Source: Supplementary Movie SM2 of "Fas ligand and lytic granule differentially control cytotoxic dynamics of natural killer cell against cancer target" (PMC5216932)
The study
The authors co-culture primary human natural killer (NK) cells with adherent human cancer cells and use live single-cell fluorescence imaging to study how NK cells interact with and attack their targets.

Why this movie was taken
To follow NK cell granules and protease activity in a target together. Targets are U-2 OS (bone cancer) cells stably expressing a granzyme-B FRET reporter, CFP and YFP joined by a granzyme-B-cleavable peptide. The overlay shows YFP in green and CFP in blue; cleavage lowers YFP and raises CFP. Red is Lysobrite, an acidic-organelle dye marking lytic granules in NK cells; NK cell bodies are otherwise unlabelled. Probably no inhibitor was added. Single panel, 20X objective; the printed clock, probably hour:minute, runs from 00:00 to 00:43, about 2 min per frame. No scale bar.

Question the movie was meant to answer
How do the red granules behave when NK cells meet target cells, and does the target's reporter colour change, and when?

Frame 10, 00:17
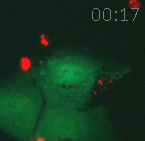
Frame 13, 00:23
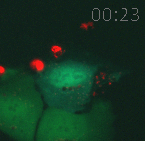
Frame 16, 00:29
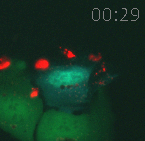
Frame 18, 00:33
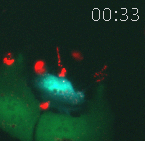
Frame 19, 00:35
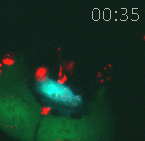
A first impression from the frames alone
Fine Lysobrite-like specks become conspicuous across the hit target only. Frames: few specks are visible in the upper target early on. From about 00:13 to 00:17 many fine red to orange points appear over much of its body and persist as pale points while it collapses. The two neighbours show only sparse specks with no matching rise. Established: perforin injury can trigger membrane repair and endocytosis, and Lysobrite marks acidic compartments. Inference: the target's own lysosomes or endosomes may acidify, multiply or come into focus. They may instead take up released dye or granule material. Their wide spread so early argues against simple local deposition by the attacker.

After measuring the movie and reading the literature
Acid-dye specks brighten faster in attacked cell
In one filmed attack, red acid-dye specks in one cancer cell brightened abruptly as a natural killer cell struck it and it began to shrink, but specks in both untouched neighbours brightened too, more slowly, so much of the effect looks like gradual dye uptake and the cause of the extra jump is untested.

The claim was that fine acid-dye specks become conspicuous throughout an attacked cancer cell and only there. It rests on one attack, and two limits come first. The only other lytic hit available, SM4, shows no burst: no specks appear next to the attacker and the perinuclear signal halves. And the tests that would name a cause, such as labelled target lysosomes or a non-transferable granule tag, cannot be run on these movies.

The specks themselves are real. They are red-only, with little green or blue counterpart. In the one hit target, counts rise from 6 at frame 7 to 27 at frame 11 and level off, and the protease reporter begins to change at frame 8.

'Only the hit target' is wrong. Two of two neighbours also brighten, starting around frame 8 and continuing to the end of the measured window. What differs is shape. The target rises abruptly and plateaus, first beside the contact and on the right (frames 8-9), then at the far upper left (frame 10); neighbours climb gradually. The contrast is not clean: local steps in target and neighbours overlap in a patch test, with maxima of 2055 against 621 and 1000. The target's perinuclear specks were already brightening before granules dispersed.

The jump is also confounded. The target contracts sharply at frame 10, when specks first appear at the upper left, and a second killer cell arrives there. The rise beside the contact starts two frames before that sharp step, although the edge had begun to move.

The other movies support slow dye loading: with EGTA, two of two cells gain specks gradually with no step, and SM4 cells carry specks from the start. I therefore infer that gradual dye uptake by the cells' own acidic compartments explains the shared rise (about 80%). For the extra jump, contraction or focus (30%), captured dye or granule material (30%) and a lysosomal response to injury (25%) cannot be separated; overlying killer-cell membrane is 10%.

The paper's Figure 3D shows this same event and its text asserts granule transfer, but I found no description of specks in targets or neighbours; Figure 1 and the supplement do not address it. The nearest opened paper, PMC4785227, shows melanoma lysosomes moving to the synapse on T-cell contact. What remains new is one unexplained jump in one cell. It is mainly a caution that Lysobrite specks in a target need not be delivered granules.

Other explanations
(a) Released dye or granule material captured near the synapse, about 30%. For: onset at dispersal (frame 8), strongest beside the contact, attacker red falls 12048 to 4536 in frames 7-11 (cluster saturated at first); no step in SM3 without dispersal. Against: SM4 hit gives no specks; upper-left specks far from the attacker also jump. The lower cell's edge near the contact stays at 0, but it had no specks beforehand, so it tells little.

(b) Target lysosomes or endosomes acidify, multiply or move after perforin injury, about 25%. For: target-wide abrupt rise from near zero, delayed upper left; perinuclear slope 60 to 437 per frame. Against: perinuclear rise begins before dispersal; SM4 perinuclear signal falls at the hit; no movement resolved.

(c) Killer-cell membrane over the target edge, about 10%. For: near zone is within about one NK-cell width; a second large round NK cell reaches the upper left at frames 10-12, x 26 to 35, confounding those specks. Against: by eye, specks stay with the retracting target while the attacker's granules move away, frames 17-18.

(d) Bleed-through, noise or compression: not supported.

Remaining about 5%: other causes.

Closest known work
Nearest opened paper: PMC4785227 (selected passages). CTL contact makes CD107a/GFP late endosomes/lysosomes of melanoma cells accumulate at the synapse in the first minutes. Same: early change of the target's lysosomal compartment near a killer cell. Differs: labelled organelles, CTL and melanoma, movement and secretion. Left as new: only that acid-dye specks in one U-2 OS target jump at an NK hit; cause unknown.

PMC3695958 (opened, selected passages): perforin-dependent acquisition of granzyme B-tdTomato by targets, by flow cytometry. Same: red granule-derived signal in targets. Differs: protein tag, no acid dye.

PMC5216932 (source, opened): same event, claims transfer, no analysis of target specks.

Search result openings only: PMC10667805 (streptolysin O injury activates endocytosis), PMC8755444 (candidalysin, Ca-dependent lysosome exocytosis). Neither uses killer cells. Ten title/abstract searches showed no report of acid-dye specks jumping in a target at the hit; full texts were not searched.

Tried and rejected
My earlier reading that the far half of the target merely matches the neighbours was withdrawn: pooled slopes are similar (38 versus 26 and 40 per frame), but splitting it shows the upper left goes abruptly from 0 to 394 in frames 9-12. The lower-cell edge was dropped as evidence on dye spread because it has no specks to load. Unregistered spot traces failed; subpixel registration blurred frames, so integer shifts were used; selected-spot traces are biased toward late bright spots and are not relied on; near-spot signal dropped at frames 15-16 (6.4 and 4.0 from 11.1), showing residual motion. Focus check by hole contrast: -36.6 in both frames 1 and 8 with few specks in frame 1, but frame 1 also has higher background. The near zone was chosen after seeing the data; the patch test guards against this and gives overlapping distributions. Late values after target collapse or with other NK cells nearby were not used.

